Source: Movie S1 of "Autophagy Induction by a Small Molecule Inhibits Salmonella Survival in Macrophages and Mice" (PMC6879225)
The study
The authors infect cultured macrophages with Salmonella enterica serovar Typhimurium, add a small molecule, D61, or vehicle 2 h after infection, and test whether and how the compound affects the bacteria inside host cells.

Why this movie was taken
It is the vehicle side of a live-imaging comparison. RAW 264.7 mouse macrophage-like cells (grey, transmitted light, unlabelled) were infected with stationary-phase Salmonella carrying a chromosomal sifB::GFP insertion (green, bacterial GFP). Gentamicin is used in these infections to limit replication of bacteria outside cells. Single panel, 26 frames; the printed clock runs from 0 to 12 hours, so about half an hour per frame. Clock zero is probably near treatment, but this is not stated. Scale bar 20 µm.

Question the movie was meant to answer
How does the bacterial GFP signal in the macrophages change over time, if at all, and when and in which cells?

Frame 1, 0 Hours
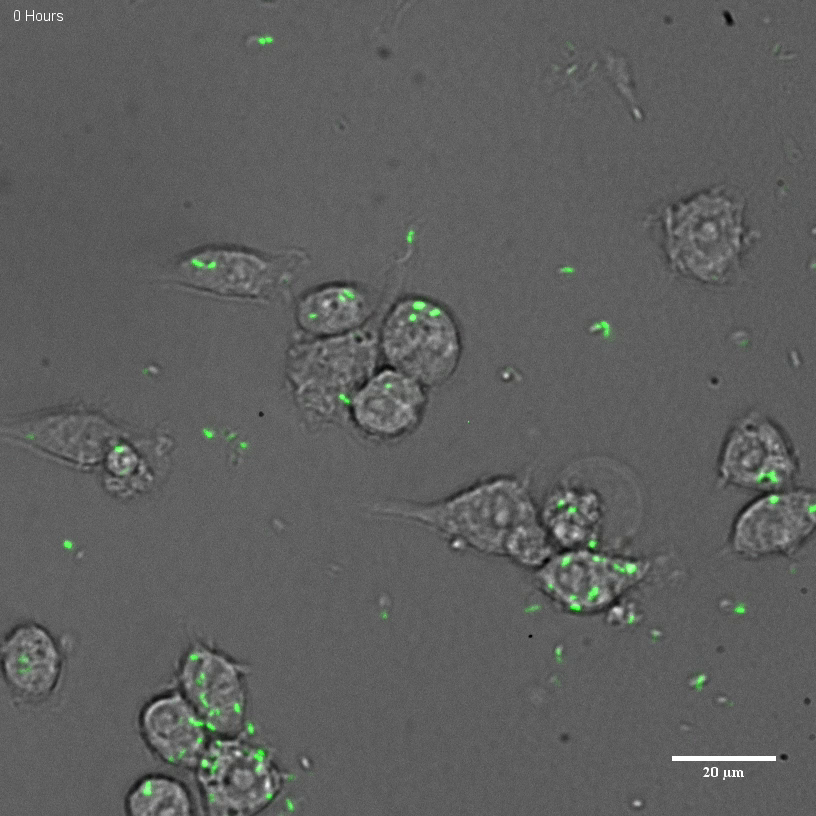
Each RAW 264.7 macrophage here is a potential host. It engulfs Salmonella into a phagosome that would normally acidify and kill its contents, but the bacterium remodels it into a Salmonella-containing vacuole. From other work, acidity and scarce nutrients there activate SsrA/SsrB, which turns on the SPI-2 secretion system and its effectors, including SifB. The sifB::GFP reporter therefore reflects both how many bacteria are present and how strongly each expresses the gene. The experiment asks whether that signal grows, holds or fades in each host, probably under vehicle alone.

At clock zero the infection is established but sparse and uneven. Many macrophages carry a few separate GFP-positive rods, a few hold around ten, and others, including an isolated spread cell and a long-tailed one, show none. No host is packed with bacteria. One rounded, granular macrophage has a pale membrane bleb and is probably dying, although it contains GFP-positive bacteria.

Bacteria lying on bare substrate also fluoresce, so GFP alone does not prove vacuolar induction. They may carry stable GFP made in the stationary-phase culture, and gentamicin-killed cells could retain it for a time. Vacuole membranes are unlabelled, so some rods over macrophages may only be attached to the surface.

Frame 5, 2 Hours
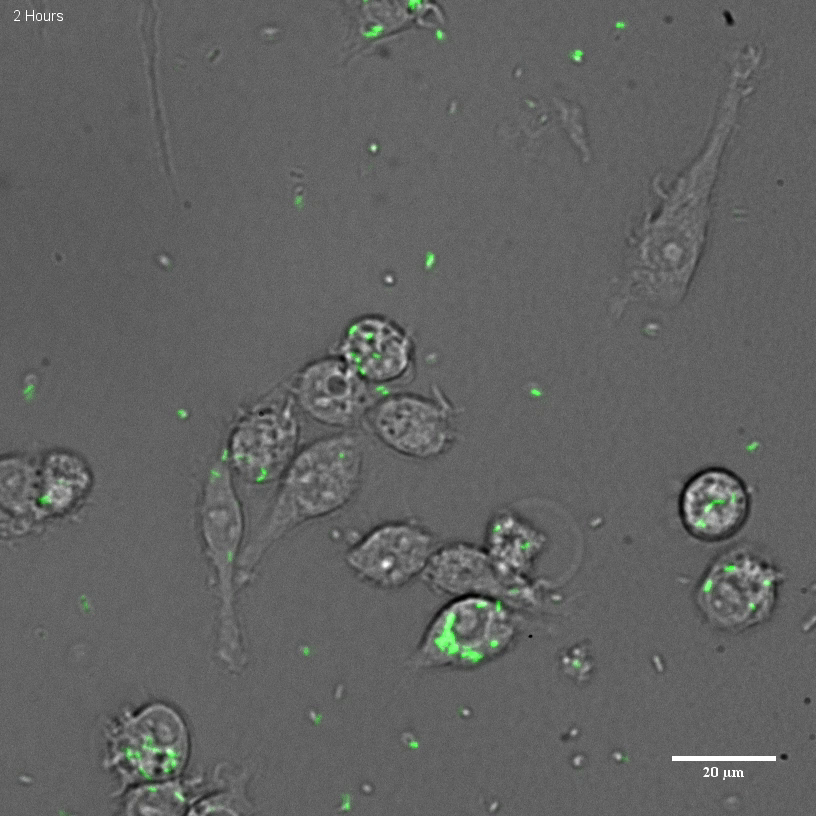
Salmonella are gaining ground in one host while most others hold steady. In the macrophage touching the blebbed cell, about ten scattered rods become a dense GFP-positive mass beside the nucleus by 2 hours. The signal there covers more of the cell, so the bacteria have probably multiplied, induced sifB more strongly, or both. Gathering alone would not add signal, though focus could exaggerate the gain. In other work, vacuoles gather near the nucleus by microtubule transport.

The neighbouring macrophages keep only a few rods each. The blebbed cell persists without gaining signal, as expected if it is a poor niche.

The hosts also move and probably divide. The GFP-negative tailed cell is replaced by two smaller cells, and the central cluster grows from four cells to about six. One rounded infected cell there seems to give a daughter with bacteria and one without, so division may dilute infection unequally. Non-fluorescent rods on the substrate are probably bacteria with little or no GFP.

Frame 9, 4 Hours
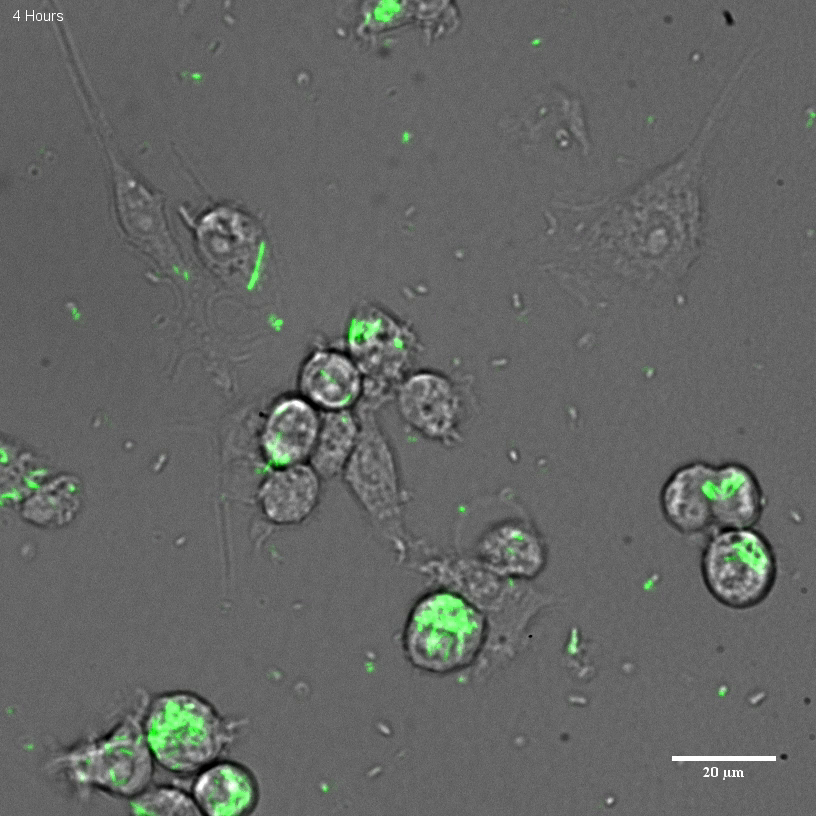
Salmonella growth is now established in several macrophages rather than one, while the culture stays split between permissive and quiet hosts. The host beside the blebbed cell fills progressively, then withdraws its bacteria-laden tail and rounds up by 4 hours. Neighbours in the lower group become similarly packed, and the right-hand pair go from separate rods to compact masses. Rounding can concentrate signal, but the gain builds over successive time points, so replication with continued sifB expression is the likely cause. Scattered GFP-positive bacteria outside cells show no comparable gain, so carried-over GFP alone is a poor explanation.

The spread macrophage and several central cells remain GFP-negative, giving no clear sign of spread between hosts. One of the right-hand pair becomes bilobed and is probably dividing, with its bacteria clustered at the cleft. An arriving macrophage first carries a compact clump of short rods, then a straight fluorescent line about 10 µm long at its edge. The total signal rises only by about a third as the line appears, so several bacteria have probably lined up end to end; one elongated, unseptated Salmonella is less likely but could look alike.

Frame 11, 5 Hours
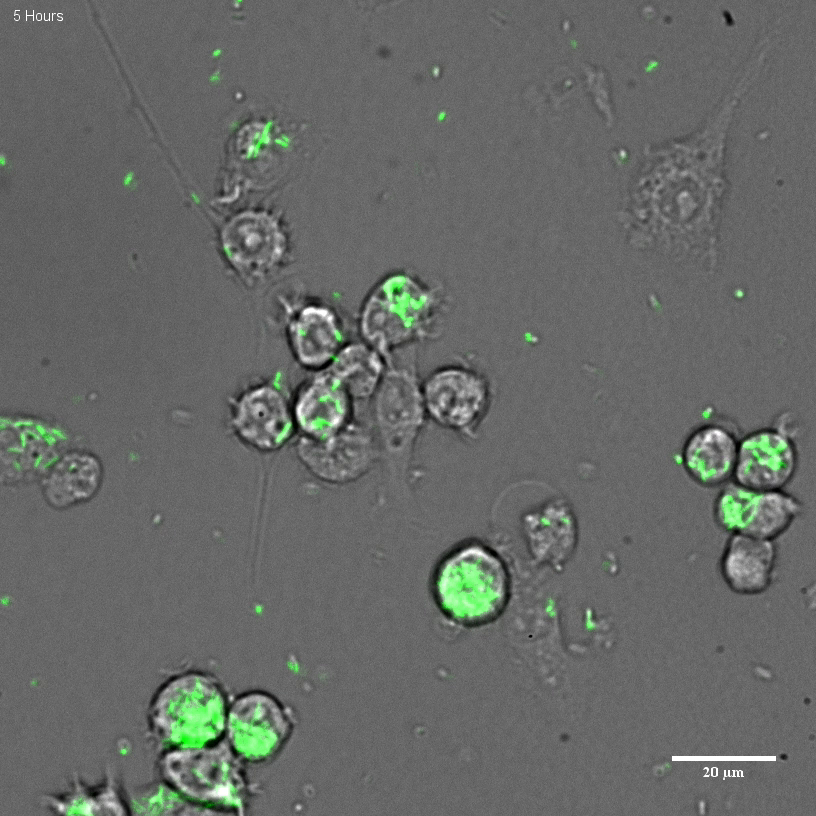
Salmonella keep filling the hosts that already supported growth, and host division is now redistributing them. The round macrophage near the blebbed cell stays packed, its GFP denser and more continuous, while the uppermost cell of the central cluster builds a larger bacterial mass. The blebbed, spread and several central macrophages stay poor or empty of signal.

The bilobed host on the right completes division, and both daughters inherit bacteria, the left-hand one clearly fewer. The infected cell below probably divides next: by 5 hours it is replaced by a cell with its bacteria at one end and a GFP-negative neighbour, though that neighbour could have migrated in. Clustered vacuoles would make such unequal inheritance likely.

The straight line of bacteria persists to about 4.5 hours, then its host holds several shorter rods, as expected if rods had lined up end to end. In the central cluster, a flat tailed macrophage rounds up with a bacterium at its edge, after long bacteria overlay its border with an infected neighbour. A flat cell in that position already showed a couple of GFP-positive rods at 2.5 to 3 hours, so transfer need not have happened.

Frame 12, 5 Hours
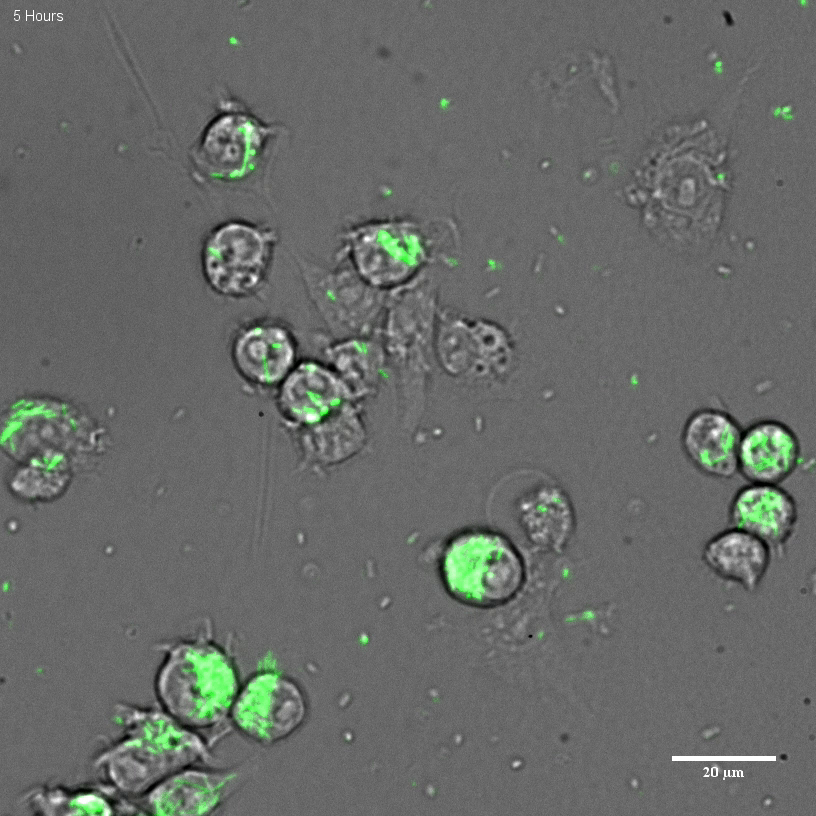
Salmonella continue to build up in the permissive hosts and now occupy much of the cytoplasm beside the nucleus. In the round macrophage near the blebbed cell and in two lower-group macrophages, a dense GFP-positive mass sits on one side, leaving the probable nuclear region clear. In the round macrophage the signal hardly changes as this happens, so it looks like rearrangement or host rotation, not clearance. These heavily loaded cells keep sharp outlines and do not visibly lyse. One lower host has a fluorescent tuft beyond its rim, perhaps bacteria in a thin protrusion, although movement between channels could give the same picture.

On the right, the host with bacteria at one end rounds up and its bacteria disperse, while its probable sister stays GFP-negative. At the left edge, a small macrophage that had shown only an occasional GFP-positive spot since about 4 hours now has bright rods where it meets an infected neighbour; simple overlap or transfer could explain the increase. A central GFP-negative cell flattens and shows large clear vacuoles, so vacuolation there does not require visible GFP-positive infection.

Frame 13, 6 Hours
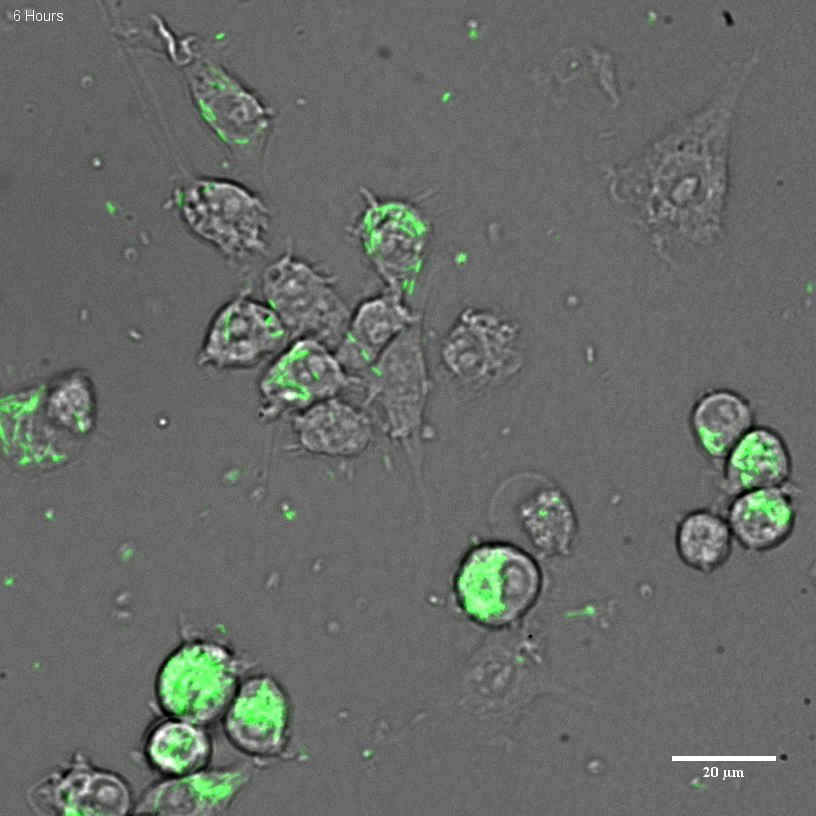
The packed Salmonella populations are holding or growing, while bacteria in less crowded hosts shift with host shape. In the larger rounded macrophage of the lower group, the one-sided GFP-positive mass now fills most of the profile. Further replication or sifB expression could do this, but so could rotation bringing the bacteria over the nucleus. Its flat neighbour retracts into a small sphere, compacting its scattered bacteria, so its brighter mass need not mean growth.

The uppermost host of the central cluster does the reverse: its clump disperses into rods around the periphery and along a tapering tail, showing that clustering is reversible. On the right, the upper daughter gathers its bacteria at one end, and the GFP-negative cell stays negative.

The small macrophage at the left edge moves around its infected neighbour and still carries signal, making chance overlap less likely, though they still touch. The vacuolated central cell loses its large clear vacuoles and looks ruffled; these were probably transient macropinosomes rather than lasting damage.

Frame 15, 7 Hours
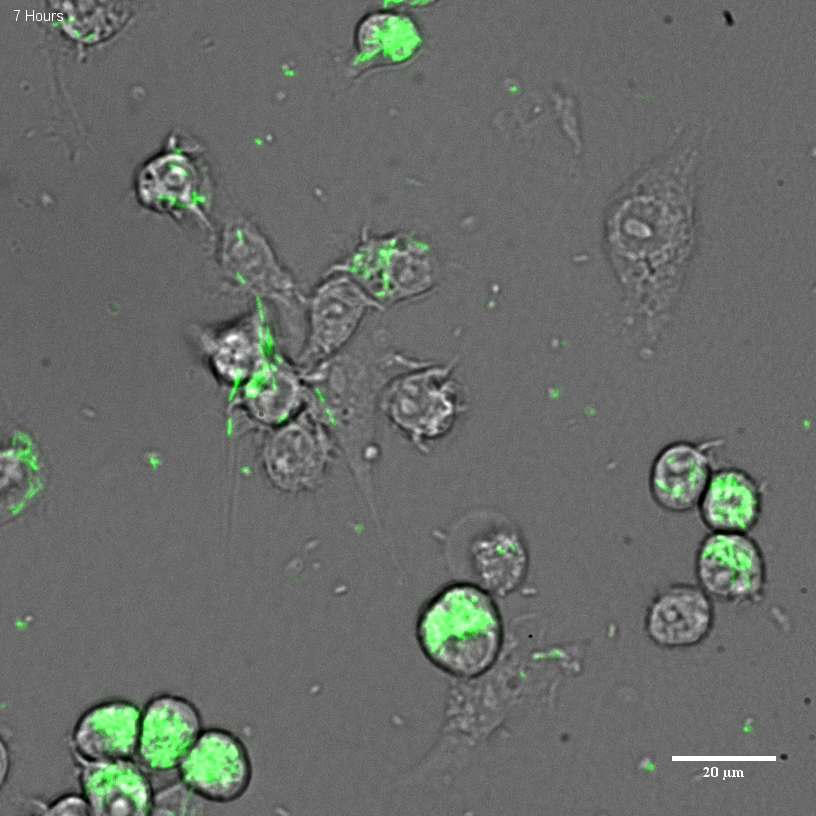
The Salmonella-packed hosts can still divide, passing dense populations to both daughters. The larger rounded macrophage of the lower group stays swollen and filled with GFP signal, then two smaller packed macrophages sit side by side in its place, so it has very probably divided. Mitotic nuclear breakdown may explain why its clear nuclear region had vanished. Division adds packed hosts without new invasion.

The round macrophage near the blebbed cell instead keeps a dense bacterial mass beside its nucleus. The two swing round together, supporting host rotation rather than clearance. On the right, the upper daughter's bacteria spread out again, and its GFP-negative neighbour stays negative.

In the central cluster, rods line up along thin host processes crossing between cells, so ownership is unclear and any transfer remains a guess. The small left-edge macrophage no longer has the rod at its rim at 6.5 hours but still shows one small GFP-positive spot; it is out of view by 7 hours, so overlap seems likelier for the rod and its own infection stays unresolved. The packed cell at the top enters from outside the field, perhaps the infected host that lay at that edge until about 4.5 hours.

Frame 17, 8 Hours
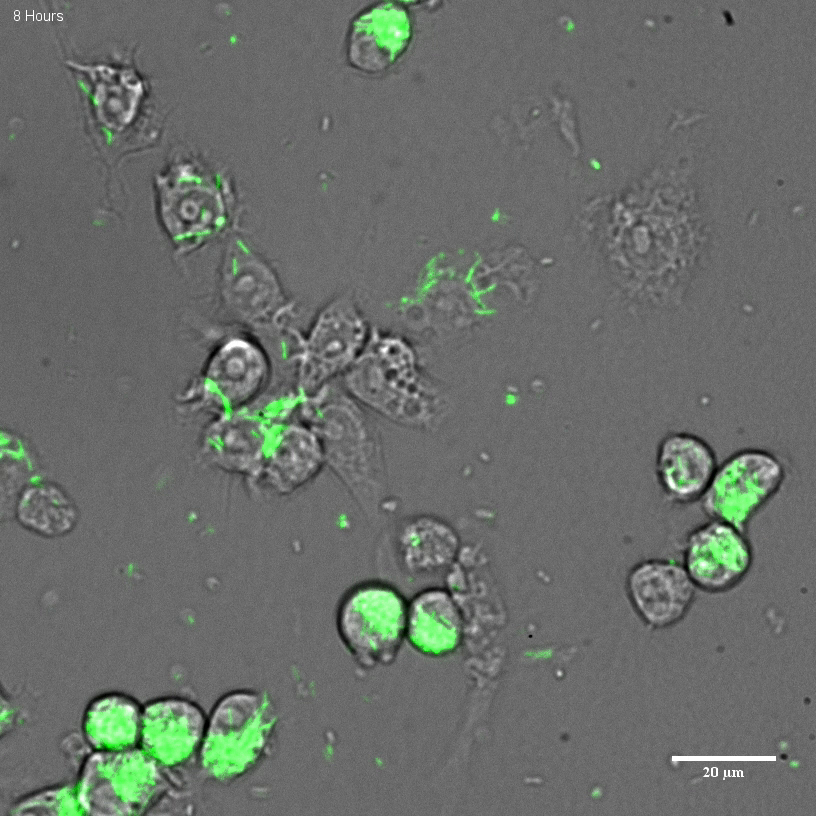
The most heavily loaded Salmonella host can still divide, and both daughters receive a large bacterial population. The round macrophage near the blebbed cell stays swollen with its GFP-positive mass on one side, then two smaller packed cells lie side by side in its place. No other packed host was close enough to be a likely newcomer, so this is very probably division. With so many bacteria, neither daughter is likely to escape inheriting some, unlike the sparse hosts earlier. The small blebs on one daughter may be leftovers of division, not necessarily death.

On the right, the two most infected hosts gain denser signal, suggesting continued growth or sifB expression, while their neighbour stays largely GFP-negative. The uppermost central host flattens and moves outward, spreading its bacteria into separate rods without clear gain. In the cluster, bacteria bunch where several cells meet, so their owner remains uncertain, but their GFP rises to about 1.6 times its level at 7 hours. Late growth or stronger sifB expression has therefore probably begun there too. A GFP-negative macrophage there develops clear vacuoles, again showing vacuolation without visible infection.

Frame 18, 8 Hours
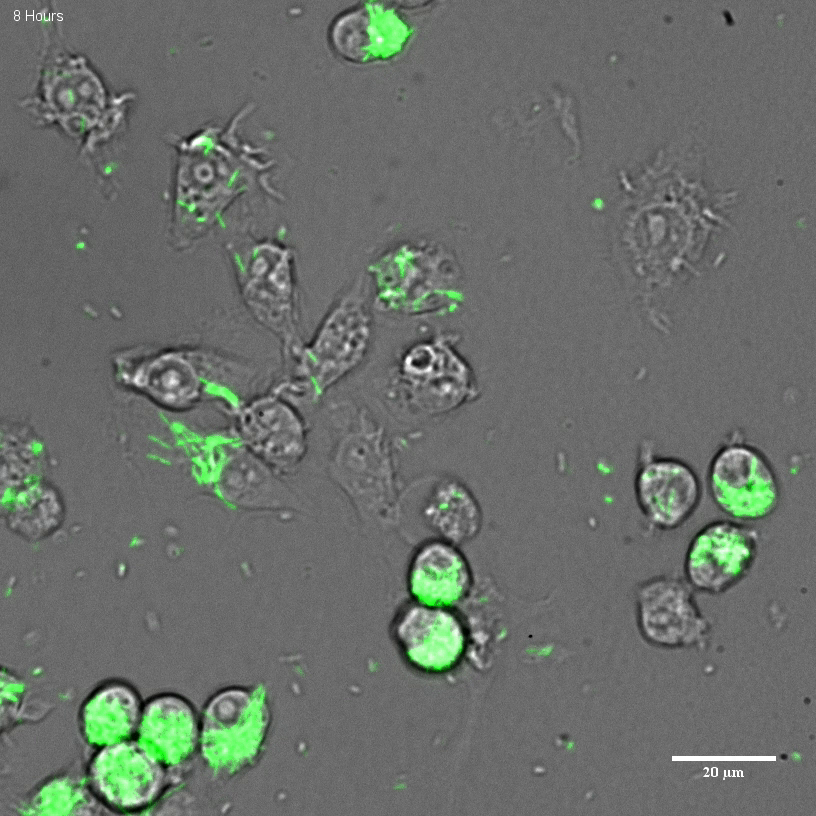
The bunched Salmonella in the central cluster now appear to belong mostly to one thin macrophage. As the crowded cells separate, this host flattens, and its bacteria fan out into distinct rods and strands on one side of its nucleus. The rounded cell beside it has little or no GFP, so the earlier overlap need not mean transfer. The upper-left cell also spreads, but the bright band where it meets that neighbour still has no clear owner.

The two daughters near the blebbed cell swing around each other and keep dense, one-sided bacterial masses. The small blebs are largely gone and the outlines stay sharp, favouring leftovers of division over death.

The uppermost central host contracts again without a clear gain in signal. One large lower-group host rounds up, still packed, while the right-hand pair hold their load. The spread macrophage ruffles but stays GFP-negative. In the vacuolated GFP-negative cell, one large vacuole now dominates, perhaps through macropinosome fusion.

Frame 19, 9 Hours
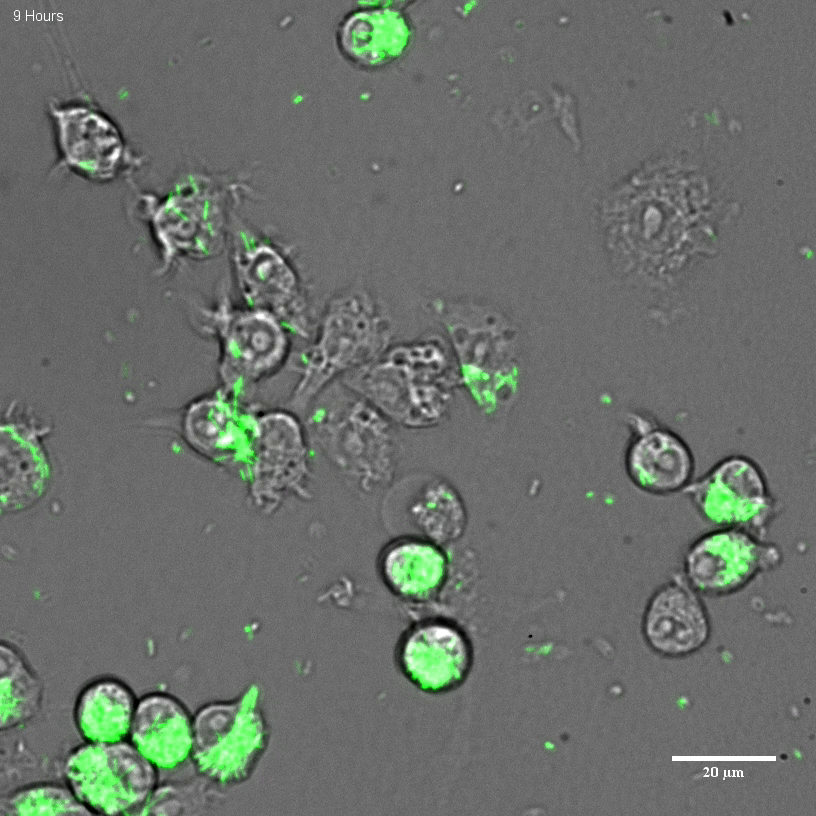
The packed Salmonella populations are now holding, with most of the change coming from host movement. The two daughters near the blebbed cell crawl apart, each keeping a dense bacterial load, which confirms them as separate, viable cells. The upper one's GFP now covers most of its profile, more likely because it has turned than because its bacteria multiplied within half an hour. The blebbed cell still carries only a few rods, in keeping with a dead or failing host.

In the central cluster, the fanned-out bacteria regroup into a compact mass where a rounded macrophage meets a ruffled one. Both could descend from the earlier pair, so my assignment to one thin host is less secure. The uppermost central host flattens and moves outward, its bacteria gathered at one end without clear gain.

The vacuolated GFP-negative macrophage spreads and replaces its dominant vacuole with several smaller ones, supporting transient macropinosomes. The spread macrophage flattens and shows no clear infection.

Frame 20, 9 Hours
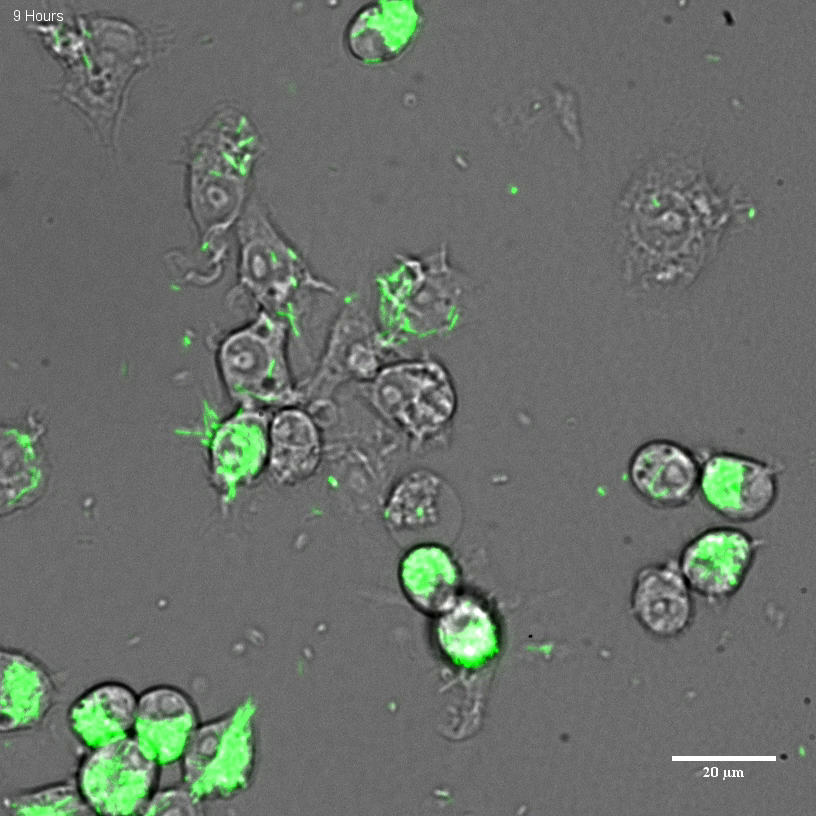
Salmonella loads are holding in the packed macrophages, while host contraction and turning rearrange them. The upper daughter near the blebbed cell again shows a clear zone beside its dense GFP-positive mass, supporting the view that its earlier filled look came from turning. The two daughters touch again, so their separation was brief. Two lower-group hosts likewise show one-sided masses beside clear regions, with no sign of lysis.

In the central cluster, the shared bacterial mass now lies in one rounded macrophage, while its neighbour is essentially GFP-negative, arguing against transfer between them. Rods project beyond this host's rim, probably held in thin processes left as it contracts, though attachment outside or escape is possible.

The uppermost central host moves back toward the cluster and ruffles, scattering its bacteria around its edge. The previously GFP-negative spread macrophage now has a small internal-looking spot and a GFP-positive rod at an extended process, perhaps capture of an extracellular bacterium; chance overlap remains possible.

